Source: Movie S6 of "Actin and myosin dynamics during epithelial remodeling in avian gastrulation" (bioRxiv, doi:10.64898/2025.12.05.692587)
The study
The authors made transgenic Japanese quail lines reporting actin and myosin, and image live embryos cultured outside the egg to follow both proteins while epithelial cells divide, rearrange or leave the epiblast around gastrulation.

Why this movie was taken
It is a close-up, high-time-resolution view of cell ingression, in which epiblast cells leave the epithelium, at the primitive streak of an untreated stage HH 3 embryo. Myosin-tdTomato (magenta) reports myosin regulatory light chain; LifeAct-mNeonGreen (green) reports F-actin. Three stacked panels show the same field: merge (top), myosin (middle), actin (bottom). White arrowheads mark the cells of interest; white arrows, added later, mark places the authors point to inside these cells. Acquired at 4.6 s per frame; clock in hour:min:sec, reading 00:00:00 in the first frame and 00:01:40 in the last usable frame. The file holds many repeated frames, so playback may pause. Scale bar 2 µm.

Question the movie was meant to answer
Where are actin and myosin in an ingressing cell, how do they move over seconds, and how does the cell outline change meanwhile?

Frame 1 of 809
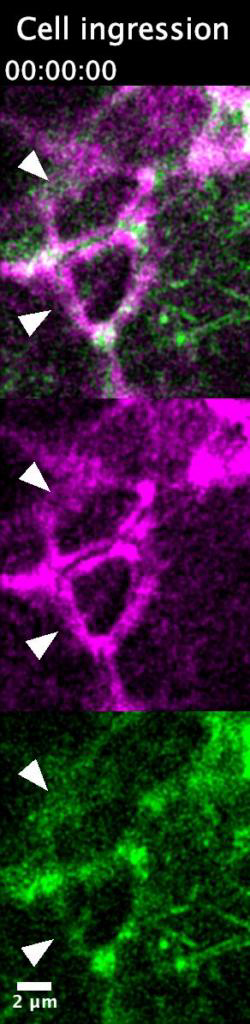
The epiblast is an epithelial sheet whose cells are held together near their apical surface by junctions lined with actin and myosin II. At the primitive streak, cells shrink their apical surface, detach from neighbours and move inward to form mesoderm and endoderm. In other epithelia, myosin drives this shrinkage by pulling on actin either around the junctions or across the apical cortex, often in pulses, with adhesions passing the force to neighbours. Imaging every few seconds can test which pool acts here, and whether the outline shrinks steadily or in steps.

The two marked cells already have small apices: the lower one is only about 4–5 µm across, much smaller than the neighbour beside it, so both have probably begun constricting, though one frame cannot show movement. Myosin forms a nearly continuous belt around the lower cell and little in its centre, favouring a junctional pool for now. Along the border between the pair it resolves into two parallel lines, probably each cell's own cortex. The upper cell's far edge is less distinct. F-actin is patchier, concentrated where several cells meet, as expected if tension is anchored at vertices. The large neighbour has little myosin but carries actin spots and thin actin bundles, possibly microvilli or other apical protrusions.

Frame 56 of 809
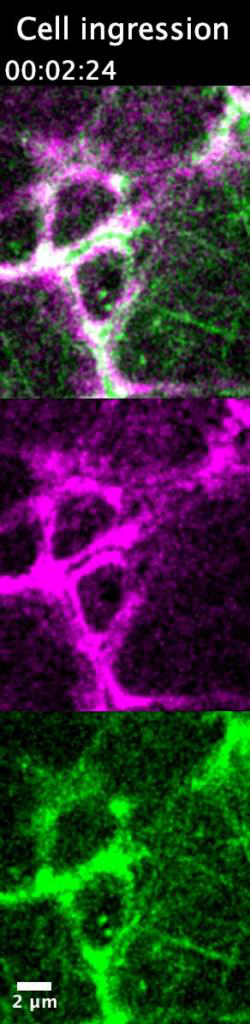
Both marked cells begin constricting together. Each apex holds its area for about the first 70 s (roughly 14 µm² in the upper cell and 12 µm² in the lower), then falls to about 9 µm² by 02:24. The lower cell's clear interior narrows from about 3.4 to 2.8 µm and rounds up, while the upper cell shortens along its long axis from about 5.6 to 4.4 µm. A hold followed by shrinkage hints at stepwise constriction, though one step cannot establish a rhythm.

Myosin strengthens along the upper cell's formerly indistinct far edge, nearly completing its belt. Faint, diffuse myosin also covers this cell's centre, low from about 00:40 to 01:05 and higher from about 01:24, as the apex shortens. A weak pool across the apex may therefore add to the junctional belt, though haze from the approaching far edge could contribute. In the lower cell an F-actin spot persists from about 00:20 and drifts roughly 1.4 µm toward the lower vertex by 02:16, with at most faint myosin. It may be a microvillus, an endocytic site or actin carried by a cortical flow.

F-actin now lies between the two myosin lines on the shared border, suggesting junction-anchored actin flanked by each cell's myosin cable. Actin brightens at most contacts late on, which could be recruitment or a focus shift.

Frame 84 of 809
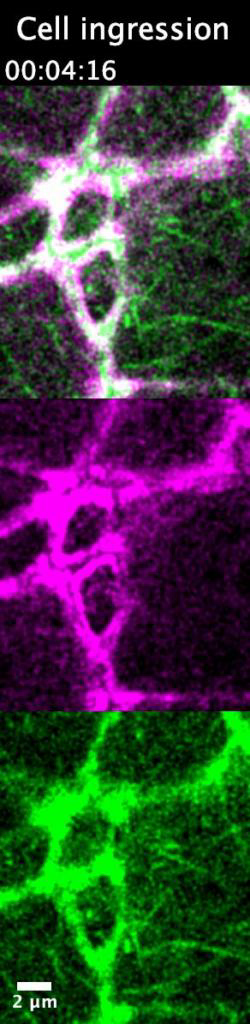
Both apices keep constricting, and largely in step. From 02:24 to about 03:12 they shrink together, the upper from about 9 to 7 µm² and the lower from about 9 to 6 µm². They part only afterwards: the lower cell stalls near 6 µm², while the upper continues to just under 5 µm² by 04:00 and then stalls too. The lower cell loses width (about 2.8 to 2.1 µm) more than length, so its outline turns from rounded to a wedge. The shared timing suggests a common trigger or mechanical coupling through their border, with each cell pausing separately. A third small cell flanking the upper one stays near 7 µm², so the shrinkage belongs to the marked pair and is not a focus effect.

Myosin stays strongest in the belts. A weaker, diffuse myosin signal lies across both marked apices, highest in the upper cell around 02:50–03:12 and in the lower after 04:00, soon after F-actin streaks cross its apex at 03:52. Before about 03:40 the similar-sized third apex shows much less, so this may be a pool across the apex rather than glare from the belt, but it gathers into no compact focus.

Actin and myosin build up together at the upper cell's outer vertex as its edges shorten. This could be new recruitment, or existing cortex packed into less perimeter. Below the lower cell, two myosin lines again flank a thin actin seam, so paired cortices with actin at the contact are not unique to the shared border.

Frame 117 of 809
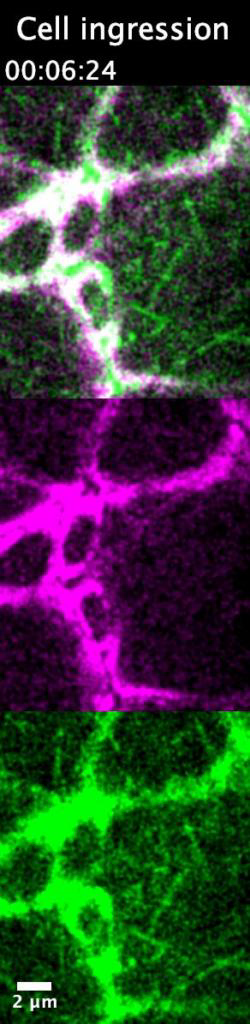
Constriction continues on both apices but with different rhythms. From about 04:24 the lower cell shrinks at a fairly steady rate, from about 6 to under 3 µm², shortening from roughly 3.9 to 2.8 µm and narrowing from about 2.2 to 1.3 µm. The upper cell pauses near 5 µm² until about 04:50, steps down to about 4 µm² by 05:12, stays there until about 06:00, then begins to narrow again. These pauses fit stepwise contraction for the upper cell but not for the lower one in this interval. The flanking third cell again changes little.

Myosin remains concentrated in the belts, but it is weak and broken along the upper cell's edge facing the large neighbour. Constriction therefore doesn't seem to need a uniform ring. Diffuse myosin over the upper cell's centre is raised around 04:32–04:40, just before that cell steps down, and drops by about 05:00. That order would suit a weak pulse across the apex, but the apex is now so small that signal from the belt could reach its centre.

Separate F-actin patches along the upper cell's outer edge have merged by 06:00, probably because shortening edges bring their vertices together, though new assembly could contribute. Actin between the paired myosin lines now arches over the lower cell, suggesting the pair's contact persists as both shrink.

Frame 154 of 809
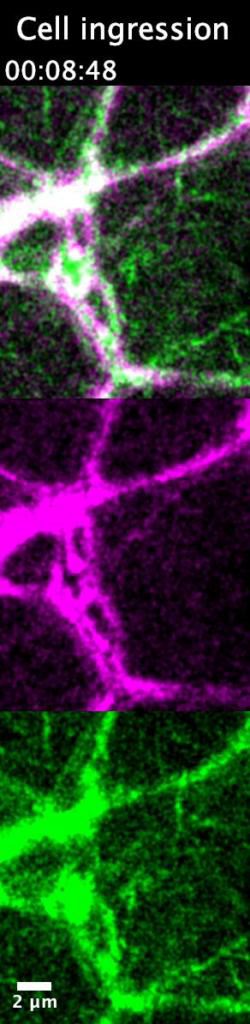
Both apices are collapsing into slits, so constriction is now directional rather than an even shrinkage. The upper cell's clear interior narrows from about 1.6 to 0.7 µm but shortens only from about 3 to 2 µm. It shrinks at nearly every sampled time without an obvious pause, which weakens the stepwise view for this phase. The lower cell keeps most of its length, about 2.5–2.8 µm, while narrowing to about 1 µm, perhaps because its neighbours hold its ends while its long sides draw together. The third cell beside them keeps an open apex of about 7 µm².

Myosin becomes more continuous along the upper cell's edge facing the large neighbour from about 07:12, completing the weak side of its belt as the cell narrows. The centres still lack a distinct myosin focus, and in slits this narrow any diffuse central pool can't be separated from the belts.

The F-actin arch over the lower cell gathers into a compact mass between the pair by 07:36. Myosin borders this mass more than it fills it, so it is probably a reinforced adhesion site on which both belts pull. Convergence of existing actin could produce it without new assembly.

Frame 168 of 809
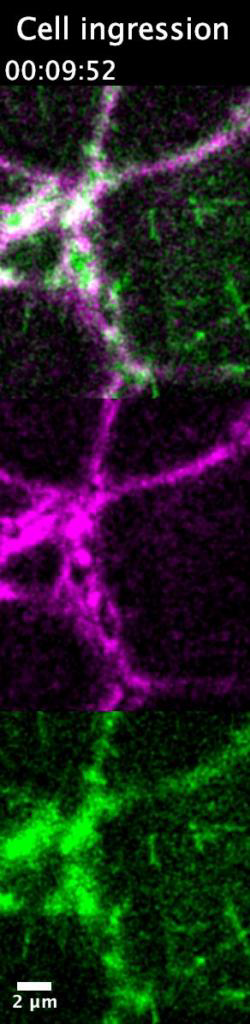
The upper cell's apex is now almost closed. Having first narrowed, it now also loses length: from about 09:04 to 09:36 the F-actin mass between the pair extends toward the upper cell's outer vertex, closing a gap of roughly 1.5 µm until the two actin pools meet. The cell's ends are probably being drawn together as its remaining junctions shorten, although actin assembling along the closing slit would look similar.

The lower cell nearly pauses. Its interior stays about 0.7–1 µm wide and shortens only slightly, so the upper cell is closing first. Its myosin belt persists around the open slit, still without a separate central patch, but at this size belt and centre can barely be told apart.

At 09:52 both reporters dim across the field, including distant junctions, so this is more likely a change of focus or display than disassembly. The bright myosin near the outer vertex then resolves into several strands, probably the crowded cortices of adjoining cells. Complete detachment isn't shown yet.

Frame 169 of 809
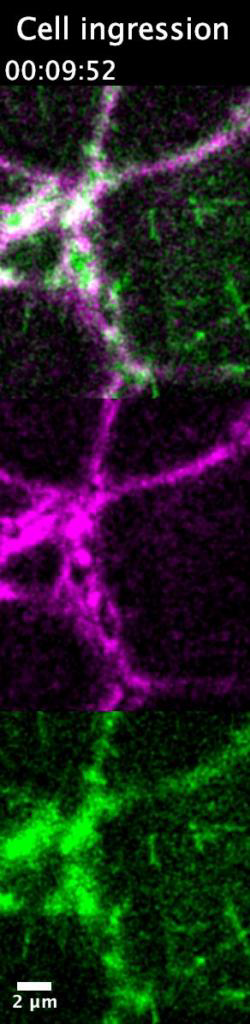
No biological time passes here: the clock stays at 00:09:52 and both reporters show the same pattern, so this is a repeated image. The unchanged outlines can't be read as a pause in constriction or as a stable end state, and they add no evidence for or against stepwise shrinkage.

The cells are therefore left where the last note put them, with the upper apex almost closed and the lower one still an open slit edged by myosin. The dimming of both reporters at 09:52 also rests on this single time point. Only a later time could show whether the signal recovers, as a focus or display change might allow, and whether the upper cell actually leaves the surface.

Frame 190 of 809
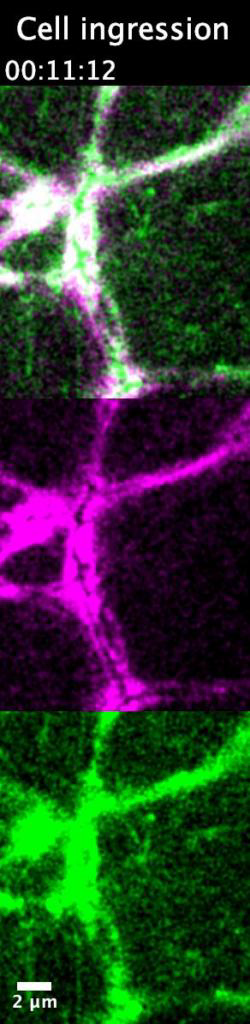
The upper marked cell no longer shows an open apex, and its crowded cortices pack into a thick actomyosin seam between its neighbours. The arrowheads are absent here, but the cells can be followed from their earlier positions. Along the large neighbour's edge, F-actin first compacts into separate masses by 10:08, which then join into one column between about 10:48 and 11:12. Myosin's small loops flatten into paired lines around a thin actin seam, as expected if opposing cortices are pressed together. The lower marked cell lags: its narrow, myosin-edged slit remains in the strand below the column, faint around 10:40 but still traceable at 11:12.

The larger myosin-edged space on the other side of the column is the apex of the third cell. It stays open at about 4 by 2.6 µm, so constriction is confined to the marked pair and has not spread to this neighbour.

Both reporters recover across the field by about 11:12, which supports the focus or display explanation for the dimming at 09:52, so the brighter F-actin can't be read as assembly alone. Short actin bundles stay visible on the large neighbour's apex, so the plane still includes the apical cortex. Detachment still isn't visible.

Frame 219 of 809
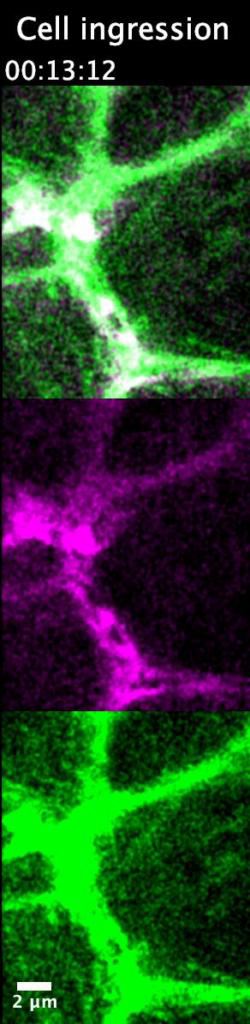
The ingressing cells' actomyosin seam holds together for over a minute, then its myosin separates into compact masses while F-actin stays continuous. Until about 12:32, paired myosin lines still run the length of the column beside the large neighbour. By 13:12 one mass remains near its upper end, where the upper marked cell closed, and another farther down, at the lower marked cell, with weak, patchy myosin between them. Myosin also fades at distant junctions, where F-actin stays strong and broad, so the focus has probably dropped below the myosin-rich apical belts onto actin-lined lateral contacts. The masses that remain bright could then be constricted apices sinking inward, though local myosin disassembly or contraction into clumps would look similar.

The lower marked cell has still not closed. Its slit is clear around 12:00–12:32, about 2 µm long and ringed by myosin, then narrows to small holes by 13:12. Having paused since about 09:00, it therefore finishes minutes after its partner. A thin F-actin bundle, with faint myosin at 12:16, briefly spans the large neighbour's apex and fades. The third cell beside the column stays open, and complete detachment still isn't shown.

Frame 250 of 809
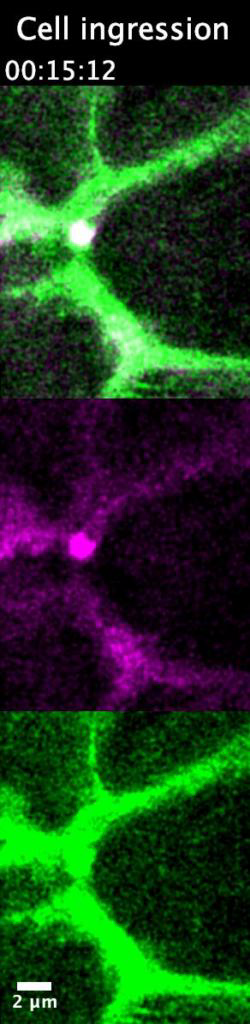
The upper cell's constricted apex has probably condensed into a single actomyosin knot. The upper myosin mass compacts from an irregular patch over 2 µm across to a rounder spot of about 1.5–2 µm, and stays bright while myosin dims elsewhere. A focus change alone would not round it up, so local contraction is likely.

The lower cell's myosin mass behaves differently: its small myosin-edged hole persists to 13:52, fills in by 14:16, then blurs and weakens. That could be closure followed by myosin loss, or an apex leaving the focal plane.

Just below the knot, the F-actin column thins from about 2.5 to about 1 µm, mostly after 14:16. This column lies where the upper cell used to separate the large neighbour from the third cell, so those two are now drawn close together. Neighbours are therefore probably meeting where the ingressing cell withdrew. Actin still separates them, so a finished new junction isn't shown, nor is detachment.

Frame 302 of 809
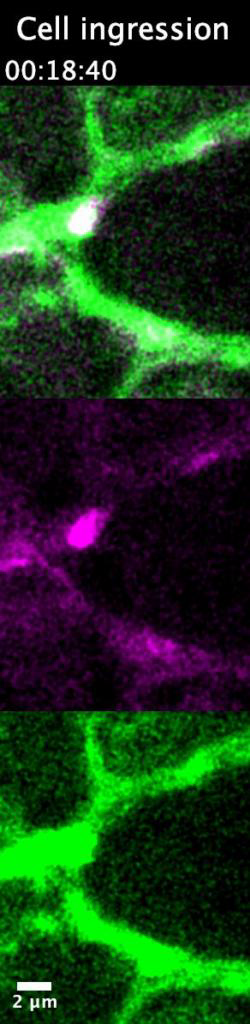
The constricted apex, if that is what the knot is, stays attached to its neighbours while the actin contact below it weakens. This contact, between the large neighbour and the third cell, thins to a faint F-actin link by about 16:24. A small actin-poor pocket, up to about 1 µm across, opens beside the link by 17:36. F-actin partly refills it around 18:16 and thins again by 18:32, but a weak bridge remains at every sampled time, so the contact is thinned rather than broken. It may be disassembling or being stretched, or may have partly left the focal plane.

Myosin stays concentrated in the knot, which lengthens by about 1 µm along the large neighbour's edge, with a tail that comes and goes. That suggests pulling toward the junction above. Its round shape was therefore transient, which weakens the case for simple local contraction.

From about 18:00 a thin myosin strand follows the third cell's edge past the pocket, toward the lower myosin mass. It could be that cell's cortex beginning to support the weakened contact, but without a membrane or junction marker neither a new junction nor detachment is established.

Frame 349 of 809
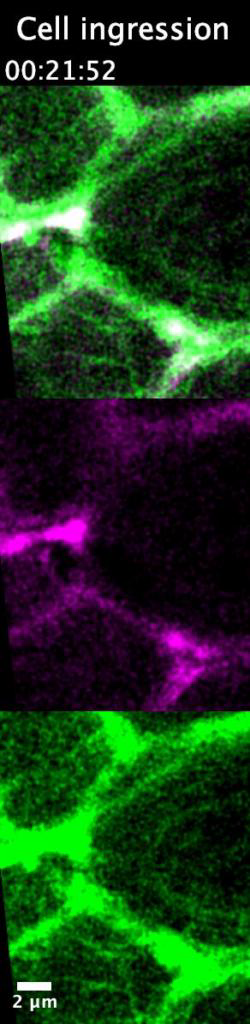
The neighbours' contact above the knot lengthens while the actin link below it breaks and then reappears. The large neighbour's edge from the knot to the next vertex grows from about 4.5 to 6.5 µm, mostly after 20:00, perhaps as neighbours extend their shared junction around the shrinking apex. Below the knot, F-actin is well bridged from 19:20 to 19:52, then thins and opens a true gap of about 1 µm by 20:40 and 1.5 µm by 21:12; a cleft also begins to separate the knot from the actin mass on its other side.

At about 21:28 F-actin spans the gap again within one sampled step, and by 21:52 myosin has sharpened at the lower vertex and fine actin bundles are back on the large neighbour's apex. So fast and widespread a change is probably focus returning toward the apical surface. There myosin forms a bar about 4 µm long or more, with the former knot at one end. The break may therefore lie mainly at a deeper level, while the neighbours stay joined apically. Myosin at this site in both views suggests the knot spans depths rather than simply sinking. Detachment remains unproven.

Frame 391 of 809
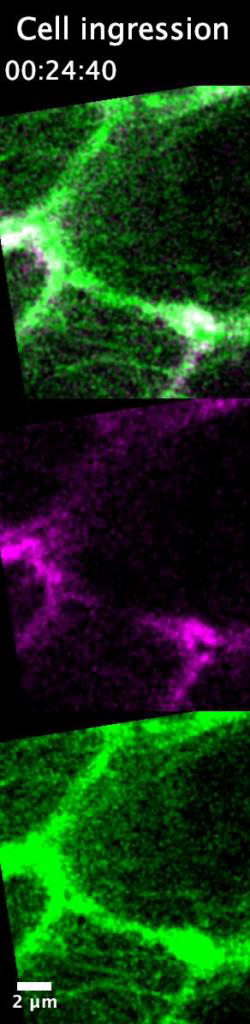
Neighbouring cells are probably sealing the contact where an apex withdrew. F-actin already bridges the region below the knot and thickens into a continuous column between about 22:32 and 23:04. Myosin builds along the same line almost together with it: weak until 22:32, it forms a clear strand of about 3 µm from the knot to the vertex below by 23:04–23:20 and persists, somewhat weaker, to 24:40. A reinforced contact that recruits actin and myosin within the same half minute would fit this, with no clear order between them. Fine bundles stay visible on the lower neighbour's apex, so a focus shift is a less likely cause, and the earlier gap was not a lasting separation.

The knot meanwhile rounds into a spot just over 1 µm across, parts from the bar by about 23:36, fades from 24:08 and is gone by about 24:24, while the bar's end draws away from it and myosin at the distant lower vertex stays bright. It could be a last apical remnant released inward, or myosin that disassembled or spread into the new contact. Its isolation and abrupt loss keep the sinking-apex idea alive, but without depth information detachment is still an inference.

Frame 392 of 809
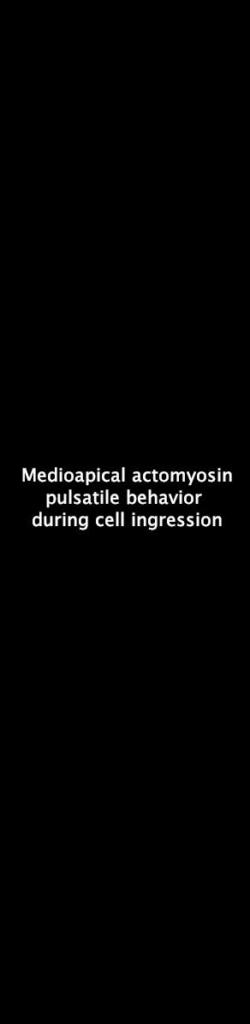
The first sequence ends here at a title card, so no cell behaviour is shown and the actin and myosin have not disappeared. It leaves neighbours joined by a continuous contact carrying both actin and myosin, but the ingressing cells' final detachment was never directly resolved.

The card announces pulsatile medioapical actomyosin, meaning a contractile network across the centre of the apex as well as around its junctions. That is the authors' description. The faint central myosin in the first sequence leaves room for it, although the belts were always far brighter, and belt and centre merged once the apices became slits. In the fly mesoderm, central myosin assembles and disperses in pulses, and some of the shrinkage is held, or ratcheted, between them (PMC4445457). In the mouse primitive streak, ingressing cells also constrict in a pulsed, ratchet-like way, through asynchronous shortening of their junctions (PMC10171865). If central pulses act here, myosin should rise away from the junctions, together with or just after actin, and the outline should draw inward as it peaks.

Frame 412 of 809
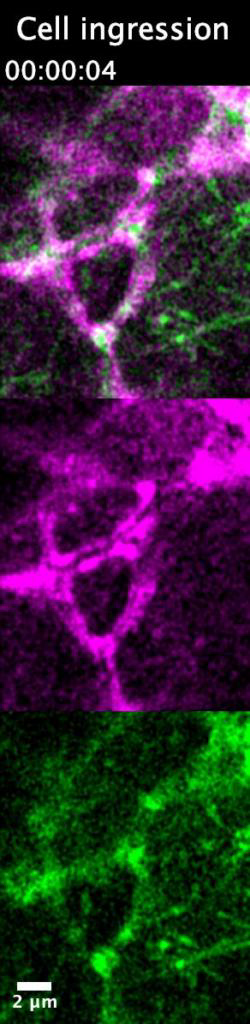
The clock restarts at 00:00:04, so the open apices are a return to an earlier stage, not a re-expansion after closure. These are the same two ingressing cells near the start of the first sequence: the layout and clock match, with a wedge-shaped lower apex about 3.5 µm wide, an upper one more than 5 µm long, and a large neighbour carrying thin actin bundles.

This moment is the baseline for a medioapical pulse. Myosin is mostly junctional, in a belt around the lower cell and in paired cortices along the shared border, while F-actin concentrates at vertices. The lower cell's centre is nearly empty of both. The upper cell's apex holds faint myosin specks, one about 0.5 µm wide just inside its indistinct far edge, without a clear actin match. These could be small medioapical clusters or noise. A pulse would require such specks to brighten, then disperse, over successive times.

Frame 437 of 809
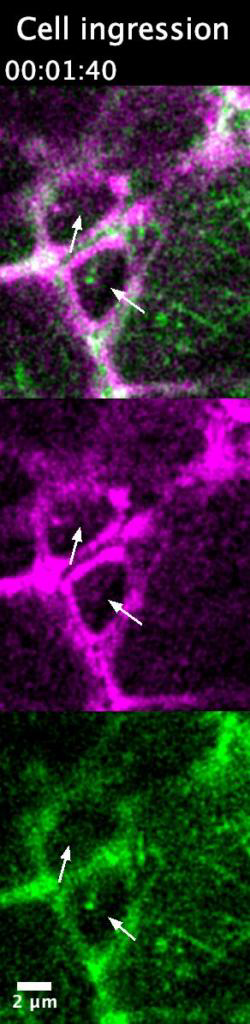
The upper cell's apex shortens as faint myosin rises across its centre, a weak candidate for a medioapical pulse. Its long axis holds near 5.5 µm until about 01:08, then drops to roughly 4.5 µm as the outer vertex is drawn inward. Diffuse central myosin is present before 00:30, falls close to the large neighbour's apical level around 00:52–01:04, and rises again from about 01:20 to 01:36, during the shortening. The rise is small beside the belt and sits mainly over the far part of the apex, where haze from the indistinct far edge moving in could contribute. F-actin shows no matching rise there. The earlier myosin did not shrink the outline, so the coupling rests on one event.

The lower cell starts constricting at the same time, losing about a fifth of its area by 01:32, with no clear central myosin rise. Its persistent F-actin spot, present since about 00:20, carries at most faint myosin. The clearer change is junctional: patchy myosin along the shared border joins into a thick, continuous arc by 00:52, shortly before both cells begin to shrink.

The arrows added at 01:40 mark where the authors see medioapical contractile flows in both apices. One weak rise in the upper cell fits that; the lower cell here points more to its junctions.

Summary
In the quail primitive streak, epiblast cells leave the sheet by shrinking their apices while neighbours keep it sealed. Two neighbouring cells began with open apices of about 12–14 µm², belted by junctional myosin, with F-actin concentrated at vertices. Both held for about 70 s, started constricting together, and by 08:48 had collapsed into slits about 1 µm wide, while F-actin between them gathered into a compact mass bordered by myosin. A third small cell beside them stayed near 7 µm², so the shrinkage was specific to the pair. The upper apex was nearly closed by 09:36; the lower one paused as a slit and closed only around 14:16. The upper cell's cortices packed into an actomyosin seam, whose myosin condensed into a knot by about 15:12 as focus probably dropped. From about 16:24 the F-actin contact below the knot thinned, opened clearly at 20:40–21:12, and reappeared as focus probably returned. From 22:32 to 23:04 F-actin and myosin strengthened there almost together, probably as neighbours sealed the contact, and the knot had vanished by about 24:24. Detachment was never directly resolved. The clock then restarts, replaying the early stage of the same cells to point out medioapical pulses.

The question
The movie answers partly. Junctional localisation is clear: myosin forms belts and paired cortical lines, with F-actin at vertices and between those lines (frames 1–154). The outline change is also clear, with joint shrinkage interrupted by pauses, then directional collapse into slits (frames 56–168). Dynamics over seconds are less clear. Weak, diffuse myosin fluctuates across the marked apices. In the upper cell it falls by about 00:52–01:04 and rises from about 01:20 as the apex shortens (frames 56 and 437), and from 02:32 to about 03:12 it exceeds that in the similar-sized third apex. It never forms a compact focus and is small beside the belts, so junctional contraction dominates what is visible, with a probable medioapical contribution. An F-actin spot in the lower apex persists and drifts, without a clear myosin partner. Ingression's final step is inferred, because focus changes obscure it after 09:52.

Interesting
1. The paired apices start constricting together at about 01:10 and their shrinkage rates rise and fall together, although they pause separately (03:12–04:50) and the lower one closes minutes later. In the mouse streak, neighbours constrict asynchronously (PMC10171865). Here a shared trigger or pull through the common border may link the start, while each cell controls its own pauses and closure. Moderately sure for this one pair. Test: cross-correlate area and myosin in many pairs, and laser-cut the shared border.

2. The apices become slits around an F-actin mass that myosin borders rather than fills (06:48–08:48). This could be a reinforced adhesion site that holds the cell ends while the long sides close. The geometry is clear; the adhesion role is a guess. Test: image E-cadherin or α-catenin and measure recoil after cutting either axis.

3. F-actin and myosin strengthen together along the contact between the large neighbour and the third cell (22:32–23:04), where the upper cell had separated them, shortly before the knot disappears. Neighbours may build a tensed contact before the last apical remnant is lost. Low confidence, given focus changes. Test: z-stacks with membrane and ZO-1 markers, mosaic labelling, and acute Arp2/3 or ROCK inhibition.

